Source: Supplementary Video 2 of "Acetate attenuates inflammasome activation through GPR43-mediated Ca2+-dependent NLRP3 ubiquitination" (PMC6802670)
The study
The authors treat cultured mouse macrophages with acetate, a short-chain fatty acid, and test whether and how it affects the NLRP3 inflammasome, a protein complex that drives IL-1β release. Part of the work looks at calcium signalling.

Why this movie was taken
It is one of four videos from the cytosolic calcium experiment, apparently in mouse peritoneal macrophages. Cells were primed with LPS (100 ng/ml, 3 h), loaded with the calcium indicator Fluo 4-AM (green, brighter when cytosolic calcium rises), treated with or without acetate (20 mM, 30 min), and in some conditions with 2-APB (50 µM, 15 min), used to inhibit InsP3 receptor signalling. They were then stimulated with nigericin (20 µM). The caption does not say which treatment this video shows, or when nigericin is added in it. Single panel, inverted fluorescence microscope. Frame interval, duration and scale are not given; many frames in the file are repeats.

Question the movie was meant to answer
Does the cytosolic calcium signal in these macrophages change over the recording, when, and in which cells?

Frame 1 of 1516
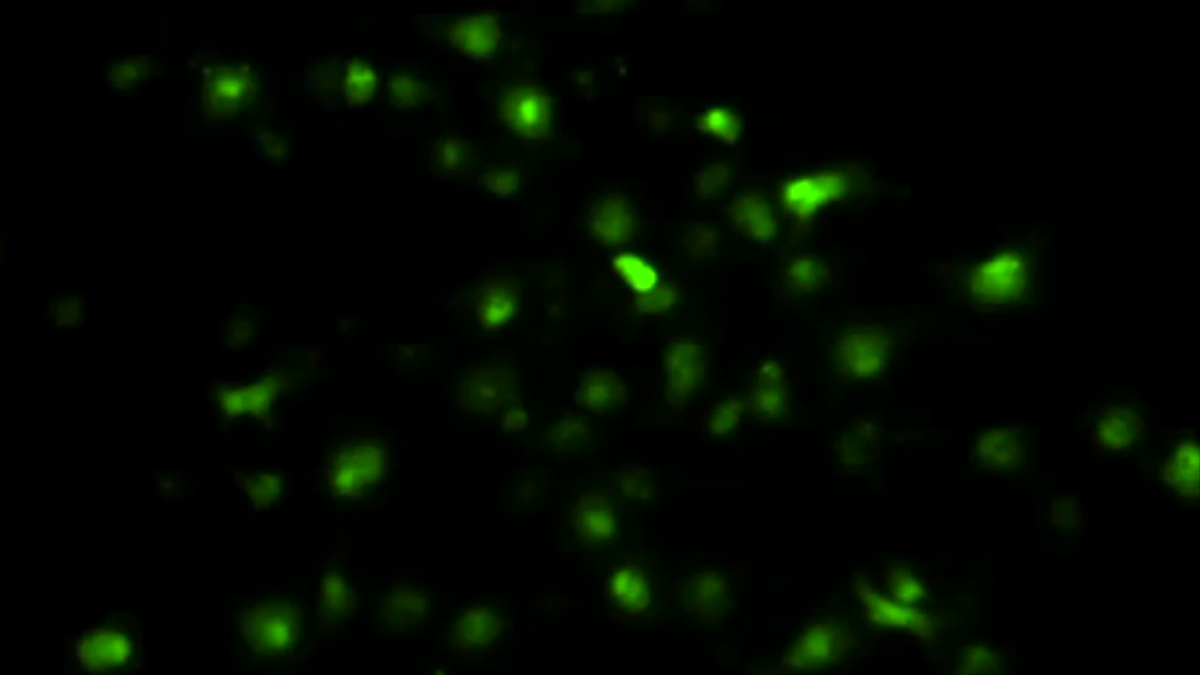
These primed peritoneal macrophages hold their cytosolic calcium far below the levels in the medium and the endoplasmic reticulum, using pumps in the plasma membrane and ER. Opening InsP3 receptors lets ER calcium out, and store depletion can then draw in calcium from outside. From other work, LPS raises NLRP3 and pro-IL-1β through NF-κB, and nigericin, a potassium/proton exchanger, drives the potassium loss that triggers inflammasome assembly. Whether calcium release contributes is debated; the experiment asks whether acetate or 2-APB alters that signal, though 2-APB also affects store-operated and TRP channels.

The population starts out uneven. Most macrophages are rounded and give a weak to moderate Fluo-4 signal, a few are stretched or spindle-shaped, and a handful are much brighter, including a compact cell touching a dim neighbour. That contrast within one touching pair shows that the difference belongs to individual cells, but Fluo-4 is not ratiometric: high calcium, more dye, a thicker cell body or early damage could each explain it. The brighter cell centres probably reflect thickness and dye in the nucleus. One frame cannot show whether any cell is already signalling, so each cell must serve as its own baseline.

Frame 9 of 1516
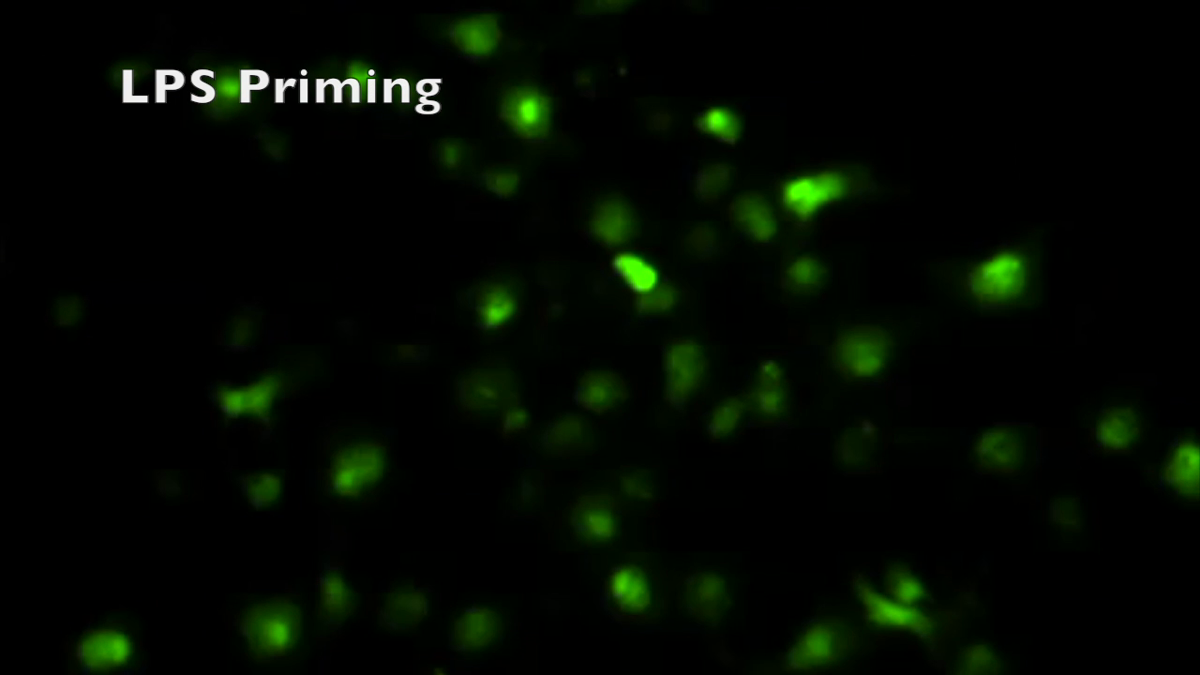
The macrophages' calcium signal holds steady: each cell stays close to the Fluo-4 level it had at the start, including the very bright compact cell and its dim neighbour, and none rounds up, spreads or loses dye. So the differences between cells persist over this interval, but it is very short because many frames are repeats. It cannot distinguish sustained high calcium from heavier dye loading or a thicker cell body.

The new information is the on-screen label, "LPS Priming". By the protocol, the 3 h of LPS came before dye loading, so the label names the state of these cells rather than a moment of LPS addition. The three companion recordings spell out acetate, 2-APB or both in their labels, so this one is very probably the arm given LPS and nigericin alone. In the primed state, from other work, TLR4 signalling has already stocked the cell with NLRP3 and pro-IL-1β, but assembly awaits a second trigger. Nothing here indicates that nigericin has been added, so this is best treated as the primed, drug-free baseline.

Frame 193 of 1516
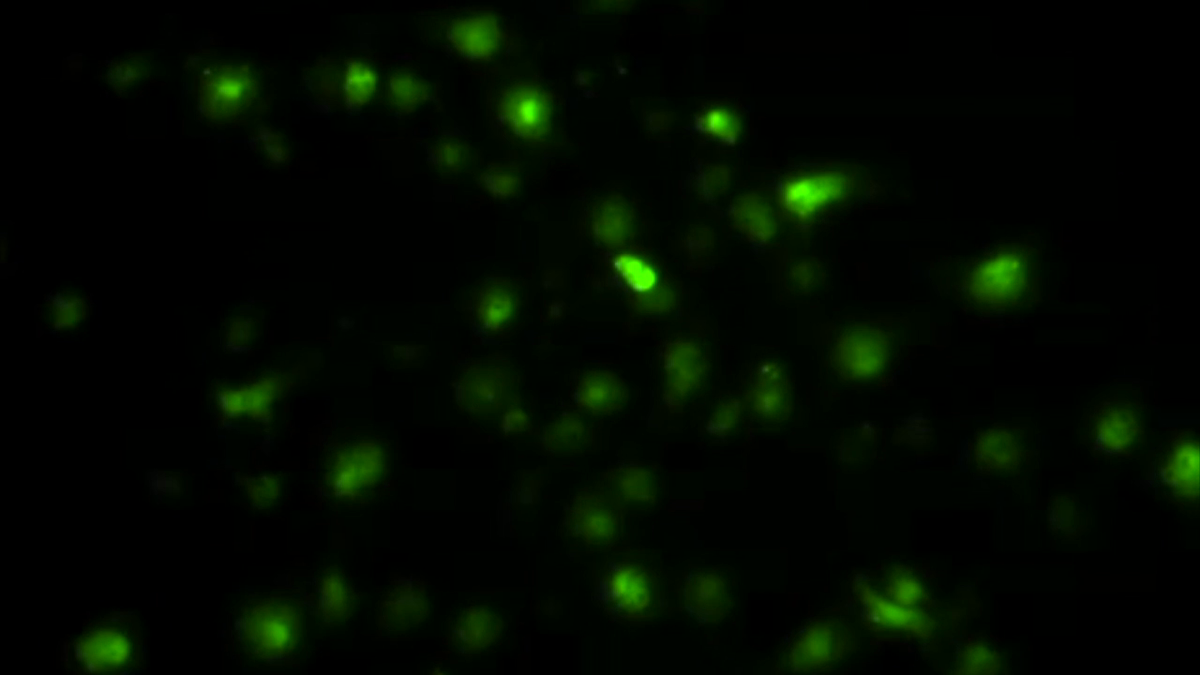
Individual macrophages are now changing their calcium signal independently, while the population as a whole stays near its primed baseline. The dim partner of the brightest compact cell fades, then about doubles its Fluo-4 signal and falls back, while an elongated cell near the centre and a small one at the left each go through a slower rise and fall at different times. A dim cell in the lower middle of the group and an isolated one at the far edge brighten moderately, and a small round cell beside the brightest elongated cell loses about half its signal. The neighbours do not follow, so this is not a shared response or a wave. It probably reflects spontaneous activity: brief InsP3-receptor release or calcium entry, then clearance by pumps. In other LPS-primed macrophages, calcium transients likewise appear while the overall signal stays stable [PMC5399176]. A focus shift or slight cell movement could contribute in such dim cells.

Many other cells, including the brightest compact one, dim slightly, which fits bleaching or dye loss; from other work, macrophages export such dyes through anion transporters. The cells revealed as the label fades are not new responders, and nothing here looks like a synchronized response to nigericin.

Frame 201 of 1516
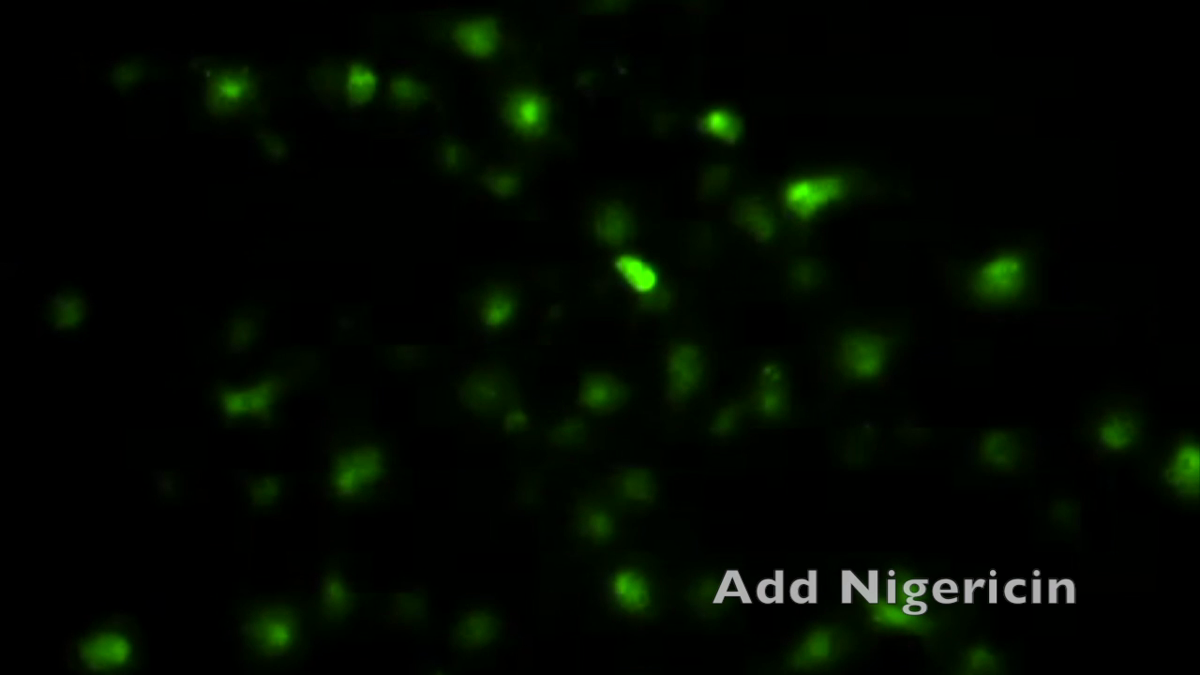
The macrophages are now marked as receiving nigericin, but none has yet answered with a clear calcium rise. Instead nearly all of them dim together, by about a seventh in the typical cell, including the large elongated cell; the brightest compact cell seems to hold, but it is near saturation. The drop is larger than the whole loss during the baseline and comes in a single step, so bleaching is unlikely. The group also shifts together by a tiny fraction of a cell width, so a disturbed dish or changed focus as the drug goes in is a likely cause. The cells under the label are hidden, not lost.

A lag before any calcium rise would make sense. From other work, nigericin must partition into membranes, where it swaps potassium for protons without opening a calcium channel, so any calcium signal would have to follow indirectly, through store release or entry. Cytosolic acidification by nigericin can also weaken Fluo-4's calcium binding, though this interval is probably too short to invoke that. The label may not mark the exact moment of contact, so the earlier baseline, not these levels, is the safer reference for judging the response.

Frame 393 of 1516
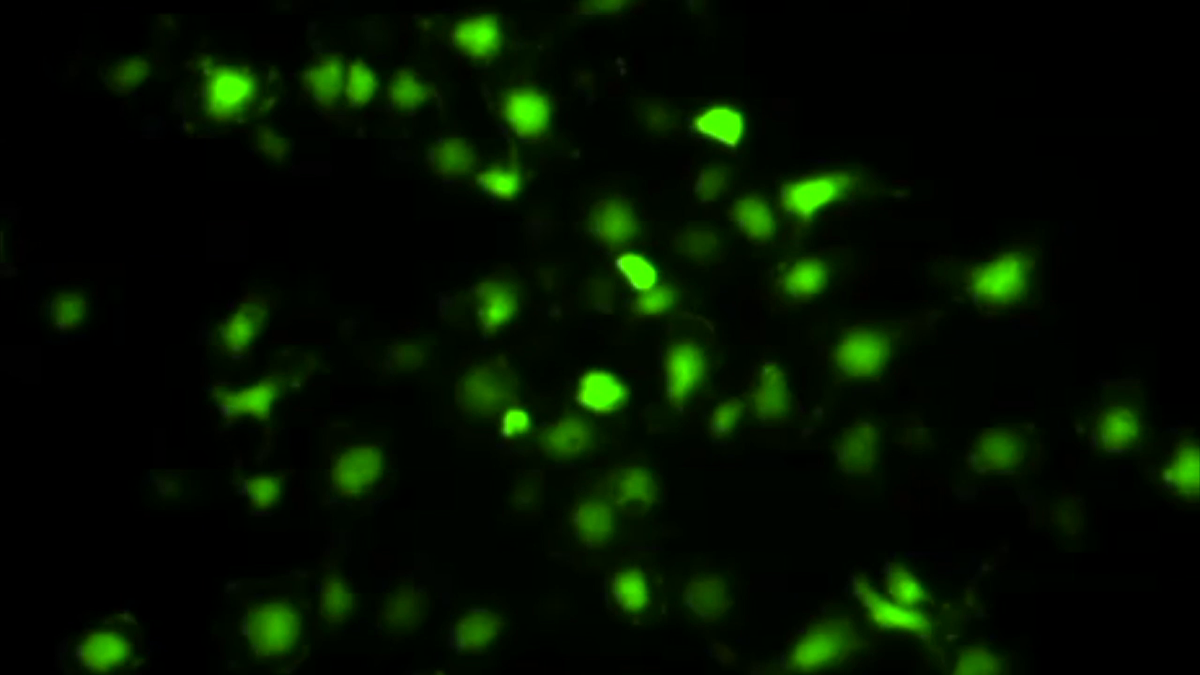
The macrophages now raise cytosolic calcium across the whole population, after a lag. Their Fluo-4 signal first sinks to roughly 60% of the primed level in the typical cell. A few cells escape this dip and lead: the round central cell and a small compact one beside it are already brightening while others still sink, and the nearby elongated cell follows. Most of the rest then rise almost together, about fourfold from the low point, and the signal is still high or climbing at the end. A few early cells, a tight main group and no clear front passing between neighbours suggest that each cell answers the shared nigericin stimulus with a similar delay, rather than being triggered by its neighbour.

The dip also follows nigericin in the acetate and 2-APB companions, so handling, focus or acidification of the dye may explain it better than a fall in calcium. Nigericin does not itself open a calcium channel, so the rise is probably indirect. With ATP, another trigger, potassium loss permits sustained calcium entry [PMC5399176]. The companion with 2-APB also rises strongly, which gives no support to an essential InsP3-receptor step, although 2-APB is unspecific and its block was not tested here. The dim partner of the brightest compact cell brightens too, so it contained usable dye, while that compact cell is too near saturation to judge.

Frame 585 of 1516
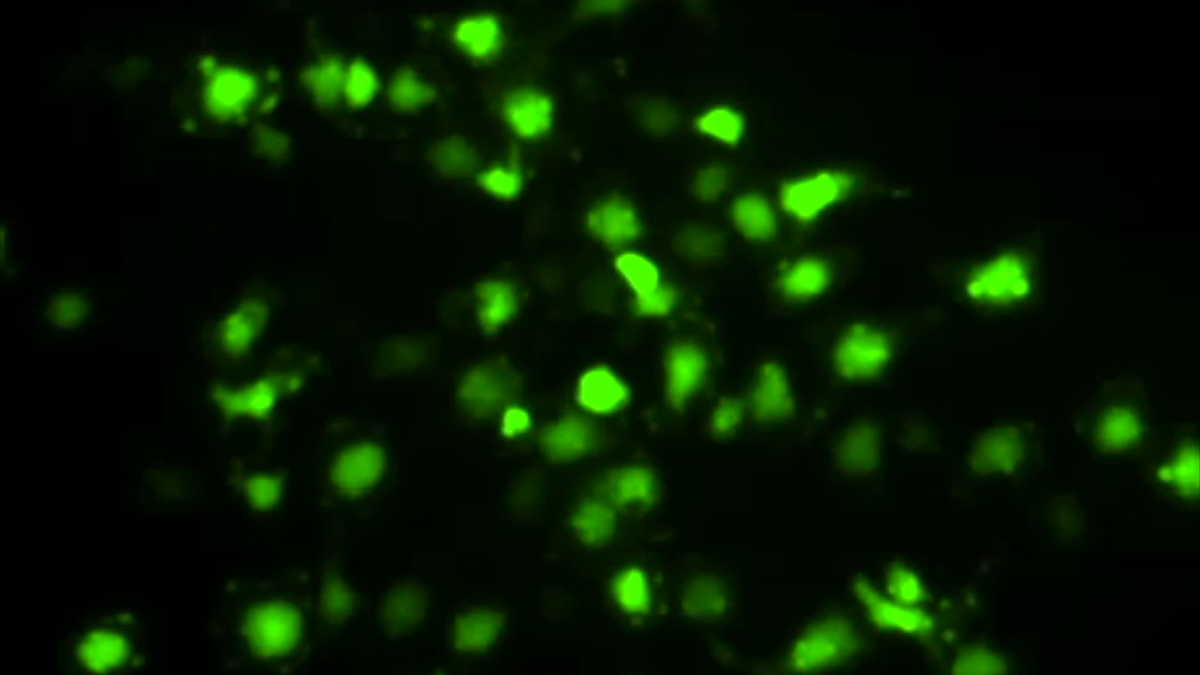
The macrophages now hold their cytosolic calcium high while many begin to change shape at the surface. Fluo-4 rises only modestly further in most cells, so the steep phase is over and a plateau is forming. Smooth outlines become knobbly: the bright cell in the upper left gains rounded, dye-filled beads around its rim, the large cell on the right bulges into lobes, and several central cells turn scalloped. These look like membrane blebs, which form where the membrane detaches from the actin cortex. Sustained calcium, potassium loss and swelling could all promote this, though sharper focus may be revealing some existing protrusions.

Most cell bodies keep their dye, so there is no sign of widespread membrane rupture, and blebbing alone does not show inflammasome assembly or pyroptosis. A weak cell at the upper-left edge fades almost completely; falling calcium, dye leakage or defocus could explain it. The brightest compact cell and its partner now seem joined by signal, probably through overlap and saturation rather than fusion.

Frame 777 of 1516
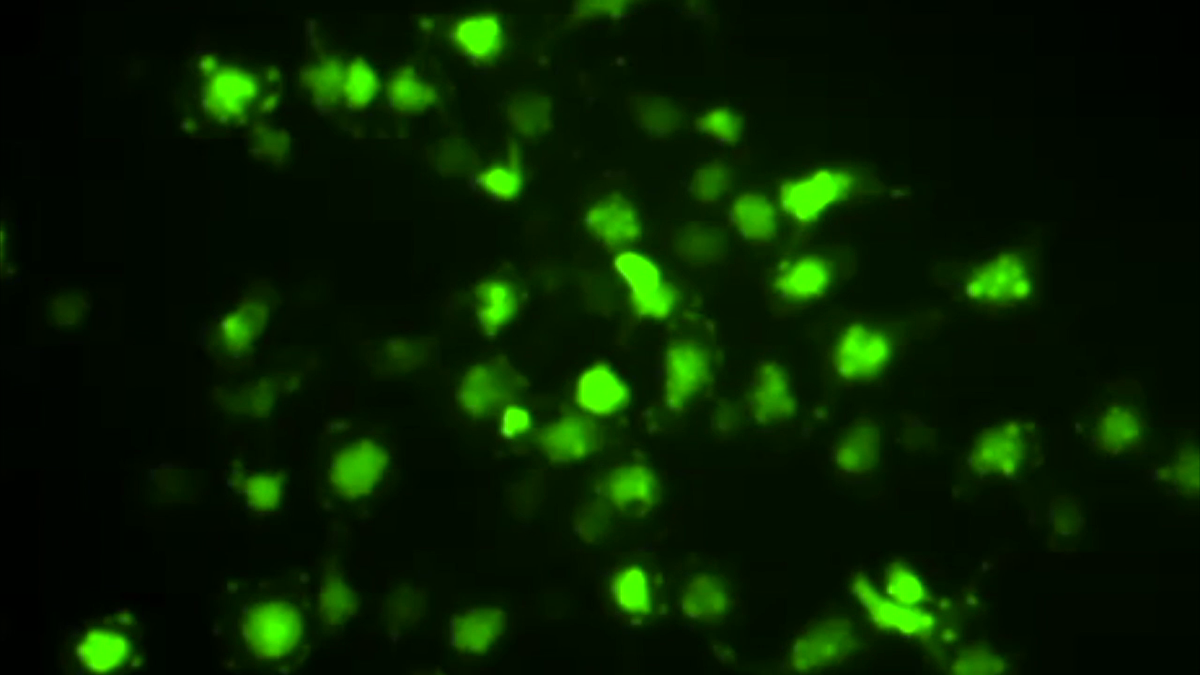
A subset of macrophages now drops out of the calcium plateau, each on its own schedule, while most of the population keeps its signal and about a quarter still climbs. The cell in the upper middle and the stretched cell at the left fade from bright to faint, and the lower cell of a central pair and the cell at the right edge lose well over half their signal. The small angular cell at the upper right and the large beaded cell on the right begin to dim. Close neighbours hold or brighten, including the upper cell of the central pair, so bleaching or defocus is a poor explanation.

Pumps may be clearing calcium, but the depth and one-way course of the loss make dye escape through a leaky membrane at least as likely. From other work, gasdermin D pores pass molecules of Fluo-4's size. A slight rise in background haze would fit dye reaching calcium-rich medium, though the faded cells keep faint outlines and have not burst. A membrane-impermeant dye would be needed to decide.

Elsewhere blebs persist or sharpen. In the cell below the lobed right-of-centre cell, a rounded bright body appears at one end and brightens, probably a dye-filled bleb or compartment that was not there before.

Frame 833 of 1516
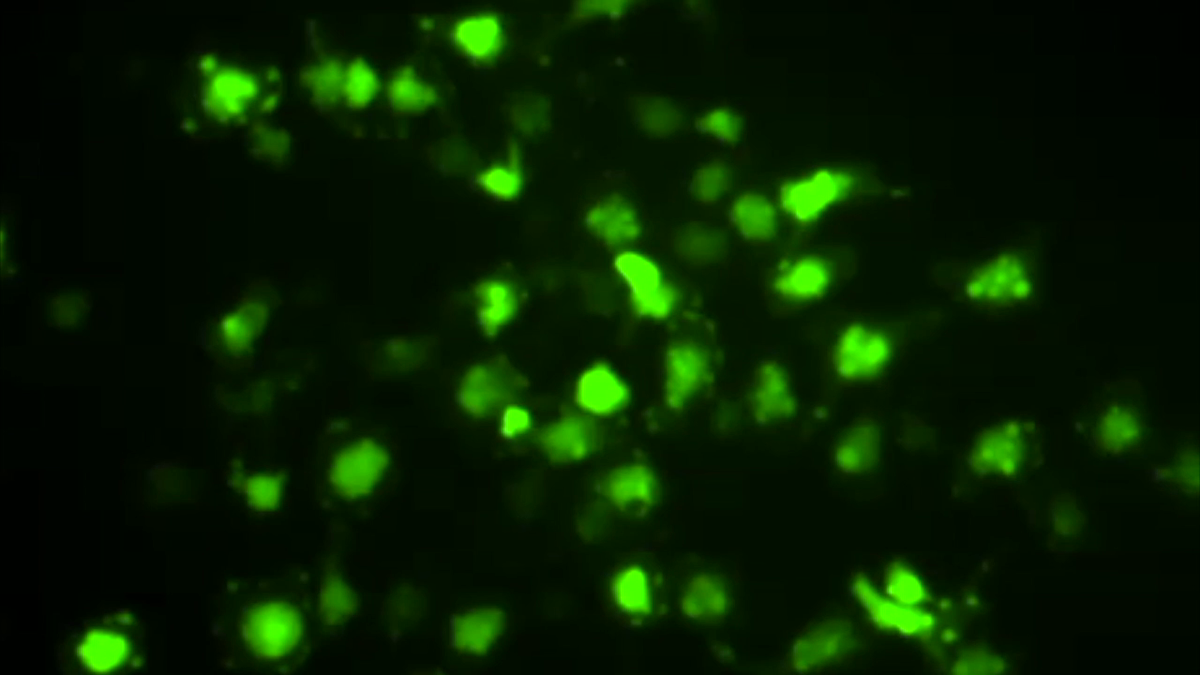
The same subset of macrophages keeps losing Fluo-4 signal, while most of the population holds its calcium plateau. The stretched cell at the left fades to little more than scattered faint patches. The upper-middle cell, the small angular cell at the upper right, the lower partner of the central pair, the cell at the right edge and the large beaded cell on the right dim further. None recovers, so this looks less like calcium oscillation and more like a one-way process: slow dye escape through a leaking membrane, or lasting calcium clearance. The gradual course argues against sudden bursting, though the unknown frame interval limits that inference.

Bright neighbours, including the large elongated cell and the round central cell, stay high, though near-saturated cells could hide small losses. Blebs and lobes barely change, so the surface remodelling has largely paused over this short stretch. Marked blebs occur both in the large cell on the right, which is dimming, and in the beaded cell at the upper left, which stays bright, so blebbing and signal loss are not tightly coupled here.

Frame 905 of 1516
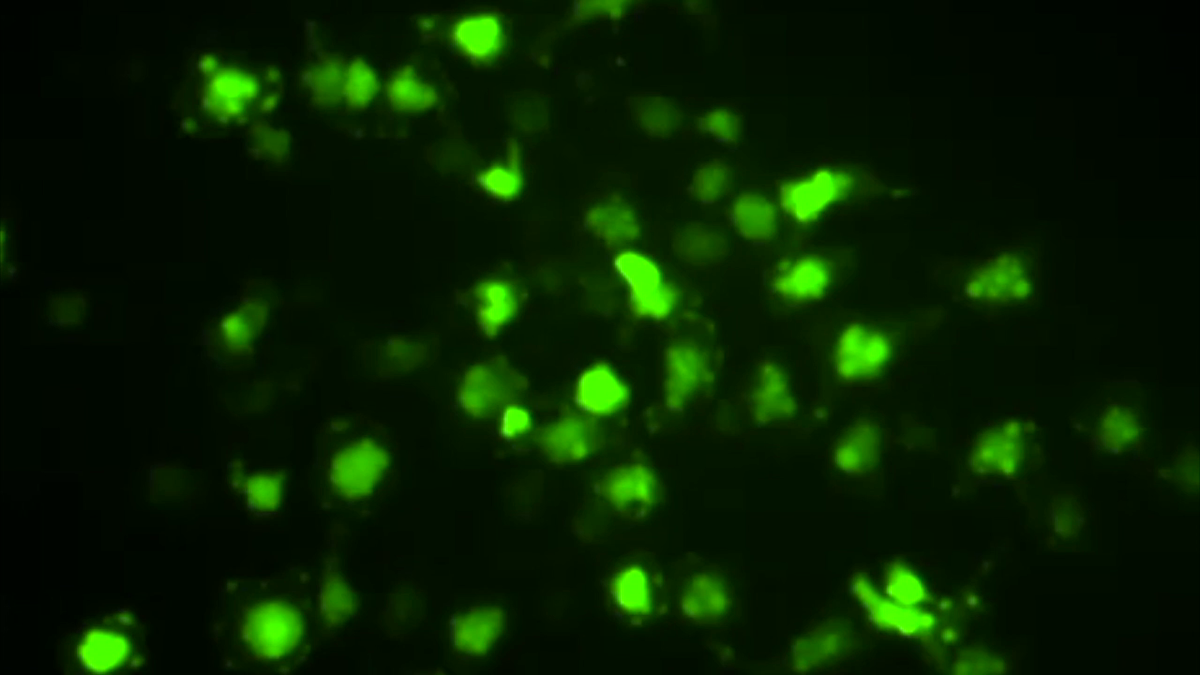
The macrophages that had dropped out of the plateau lose still more Fluo-4 signal, while most others hold a high level or slip only slightly. The stretched cell at the left is now almost lost in the background, the lower partner of the central pair and the cell at the right edge lose about a third, and the upper-middle and small angular cells also fade clearly. The decline is gradual, with no recovery or sudden collapse. The cell below the lobed right-of-centre cell goes the other way: its body and its rounded bright end both brighten slightly, so calcium is probably still rising there.

Calcium clearance alone should return a dye-loaded cell to its resting glow, so near-disappearance leans toward dye escape, although Fluo-4 is very dim at resting calcium. The background is marginally hazier, which fits leaked dye but could also be scattered light.

The large beaded cell toward the right edge loses about a quarter of its signal with its beads in place, while other lobed cells stay bright. Blebs therefore do not mark the cells that keep their dye. In those still bright, sustained calcium entry or release, or weakened pumping, may be maintaining the plateau.

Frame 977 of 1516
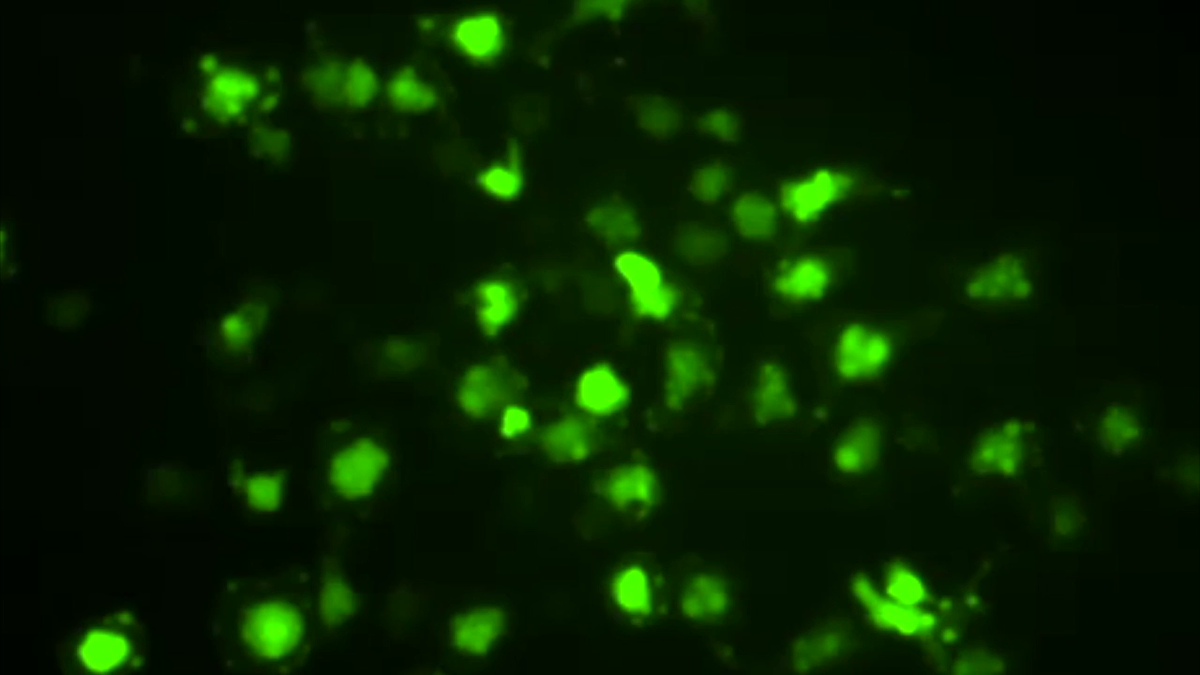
The macrophages' calcium plateau is now eroding in some cells that had held it, while their shapes barely change. One cell of the touching pair in the upper left falls from bright to moderate, and the knobbly cell toward the right edge continues to dim gradually while keeping its beaded outline. The small angular cell at the upper right and the upper-middle cell keep fading, and several moderate cells lose a little signal. None of these recovers or bursts.

The brightest cells look steady, but near saturation they could hide a similar loss. Bleaching may therefore contribute to the mild, widespread dimming, though it cannot explain the larger drops in particular cells, nor the cell below the lobed right-of-centre cell, which brightens a little more. Calcium clearance or dye escape on each cell's own schedule fits better. The knobbly cell shows that signal can decline without the blebs retracting. The surface deformation probably outlasts the peak calcium signal, but these images cannot show whether its membrane has become leaky.

